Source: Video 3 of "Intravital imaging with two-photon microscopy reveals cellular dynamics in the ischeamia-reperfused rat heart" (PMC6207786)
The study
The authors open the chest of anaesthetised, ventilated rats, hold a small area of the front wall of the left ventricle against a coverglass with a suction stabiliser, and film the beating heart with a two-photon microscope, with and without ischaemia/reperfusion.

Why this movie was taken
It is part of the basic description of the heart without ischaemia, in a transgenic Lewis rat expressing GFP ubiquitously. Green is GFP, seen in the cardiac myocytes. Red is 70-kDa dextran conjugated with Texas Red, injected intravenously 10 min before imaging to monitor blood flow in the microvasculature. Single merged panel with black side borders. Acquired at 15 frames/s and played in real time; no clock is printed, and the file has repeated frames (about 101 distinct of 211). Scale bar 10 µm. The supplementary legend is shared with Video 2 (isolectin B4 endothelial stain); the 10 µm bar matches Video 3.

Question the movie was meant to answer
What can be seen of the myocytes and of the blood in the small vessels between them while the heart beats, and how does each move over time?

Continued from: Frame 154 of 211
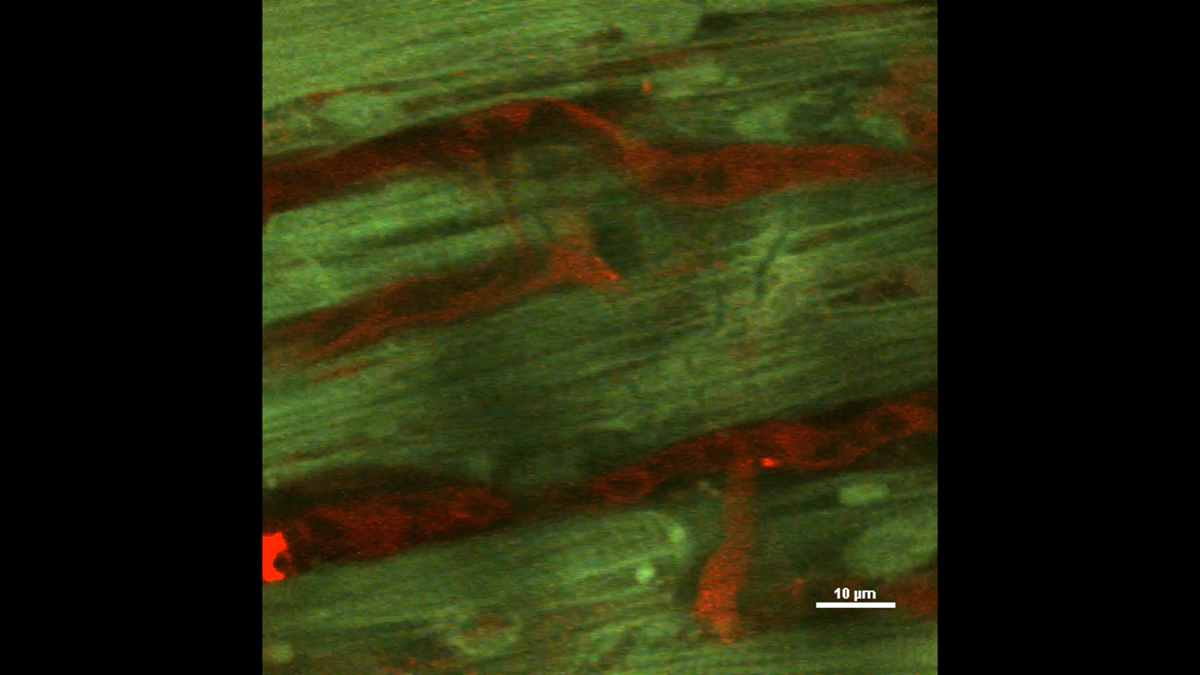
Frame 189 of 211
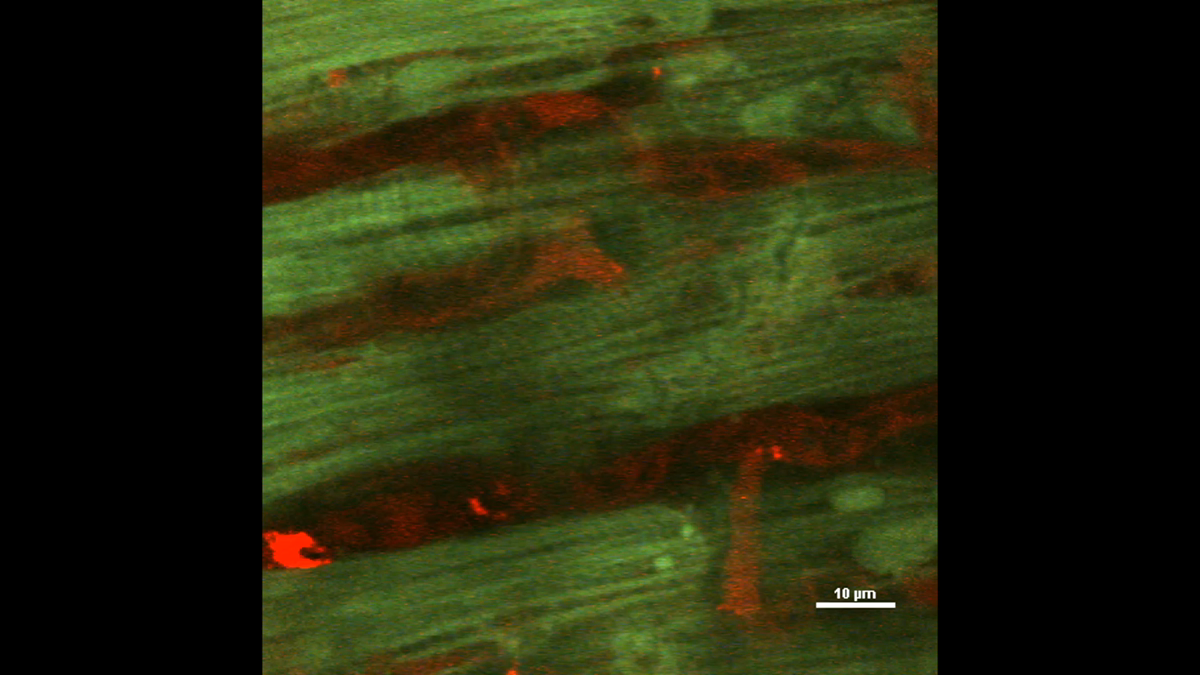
The wall completes more cycles and stays perfused: lumens keep their widths, no tracer collects between myocytes, and the lower side branch still holds plasma, only dimming near full excursion. Its lasting refill further supports a passing blood cell as the cause of the earlier gap. The slow creep continues, now about 3 µm across the fibres and a similar distance along them since the start, so the tissue is probably shifting under the stabiliser. The upper-left myocytes keep their slower, roughly 0.7 s stretch relative to their neighbours, still out of step with the main cycle.

In the lower capillary, the dextran-bright body remains held against the lower side, but its outline is now flatter and longer, with its notch opened. It looked rounder at full excursion, so it may be deformed by flow or muscle, though tilt or line scanning could do the same. The streaked cluster stays roughly 20–25 µm farther along, sharpening and blurring as it is carried. Plasma between them is patchier and dimmer, probably because more erythrocytes occupy the lumen.

In the upper-left capillary, gaps and plasma rims rearrange almost every scan, with only brief holds, each about two scans, near full excursion. Slowing there is probably variable from cycle to cycle.

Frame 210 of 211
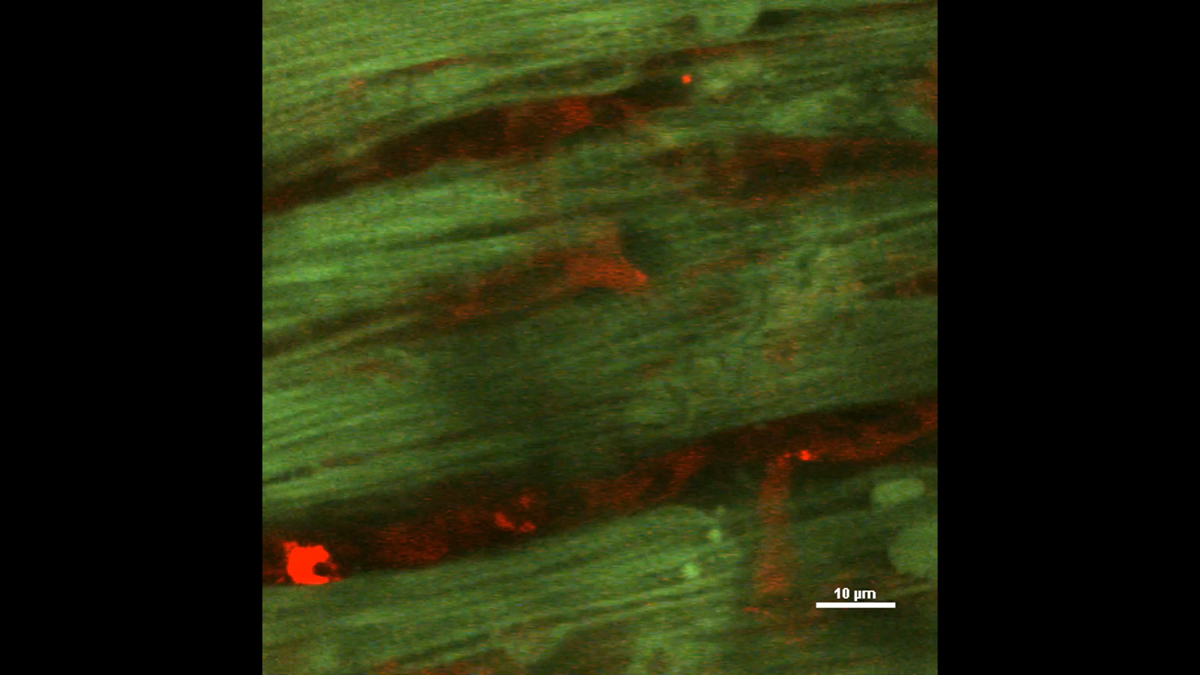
The wall ends the movie still deforming cyclically and still perfused, but creeping away from where it began. The myocytes recoil quickly from full excursion, stay longer near the opposite extreme, then slide out again, now about 3 µm farther along and across the fibres than at the same stage in the first cycles. The upper-left myocytes also swing about 7 µm relative to their neighbours over the slower rhythm.

At the opposite extreme the upper capillary again arches around a blunt myocyte end into its right-hand continuation, with a limb toward the middle capillary, and rounded, GFP-positive nuclei-like bodies briefly appear above the lower capillary. Their return near the same phase supports movement through the focal plane over vessels opening and closing. Long, curved dark streaks in the arch change between scans, so erythrocytes are probably moving, though direction stays unresolved.

The dextran-bright body becomes compact again, with a rounded notch. Its flattening was therefore temporary, and line scanning of moving tissue probably explains it better than lasting deformation. It and the speckled cluster remain in place, so both are probably held at the vessel wall while plasma between them rearranges.

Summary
The left ventricular wall keeps its myocytes within micrometres of plasma-filled capillaries, and each mechanical cycle carries both together. The movie lasts about 7 s (real-time playback; times estimated). The tissue moves on an uneven loop every 0.49 s, 13 times. It slides 4–5 µm along its fibres, jumps about 3 µm across them for roughly 0.1 s, as by frame 13 (0.4 s), then recoils, and is nearly back in place at frame 49 (1.6 s). A second rhythm, about 0.7 s long, stretches the upper-left myocytes relative to their neighbours, by about 3 µm early and 7 µm after frame 133 (4.4 s).

Texas Red dextran stays within lumens whose plasma and dark gaps, probably erythrocytes, rearrange between most scans, so the wall remains perfused. Flow in the upper-left capillary seemed to stall for up to 0.2 s near full excursion in several cycles (frames 101–103, 116–120, 147–150), but not in all.

The wall also creeps steadily, about 3 µm across and 3–4 µm along its fibres by the end. This probably reflects slippage under the stabiliser, and it keeps the dextran-bright body in view longer each cycle.

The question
The movie answers this partly. It shows clearly that myocytes, nuclei-like bodies and vessel walls move together by several micrometres in a repeating loop (frames 5–15, 49, 154, 210, and the kymograph). Upper and lower cells seem to jump by different amounts mainly because they are scanned at different moments. The movie also shows that blood changes on its own: gaps in the upper capillaries are streaked in frame 1, rounded in frame 13, and different again in frames 49 and 154, although the vessels remain recognisable. Blood patterns persist more near full excursion than elsewhere in the cycle.

It does not show flow direction or speed, because cells may travel far between scans. Faint cross-striations about 2 µm apart, probably sarcomeres, appear in the upper-left myocyte in some scans (frames 84, 120, 145), too intermittently to follow shortening through a cycle. A 0.49 s period is slow for a rat heart, and sampling at 15 scans per second would not disguise a normal beat this way. The abrupt jump suggests the faster rhythm is a slow heartbeat and the slower one ventilation, but without ECG or airway pressure this is a guess.

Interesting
The dextran-bright body, about 7 by 5.5 µm, and the speckled cluster in the lower capillary are held in place. Through every later cycle they travel with the branch-point specks, to within a few micrometres of tissue stretch and scan distortion, while plasma rearranges. The body could be an adherent leukocyte, a perivascular phagocyte or an aggregate. I am fairly sure of attachment, not identity; CD45, CD68 and platelet labels with z-stacks would test it.

A dark layer several micrometres thick separates plasma from the myocytes above the lower capillary (frames 13, 210, kymograph). It could be an off-centre erythrocyte column, interstitial space or an out-of-focus edge. Confidence is low. Labelled erythrocytes, an endothelial stain and depth stacks would separate these.

The upper-left capillary's slowing is variable. Compression, erythrocyte packing or neighbouring leukocytes could cause it, or focal shift could mimic it. Left coronary flow in rats has been found to peak in systole (PMC12949131), so the slow phase need not be systole. Confidence is moderate that patterns linger near full excursion, low for the cause; fast line scans with ECG and ventilation gating would test it.

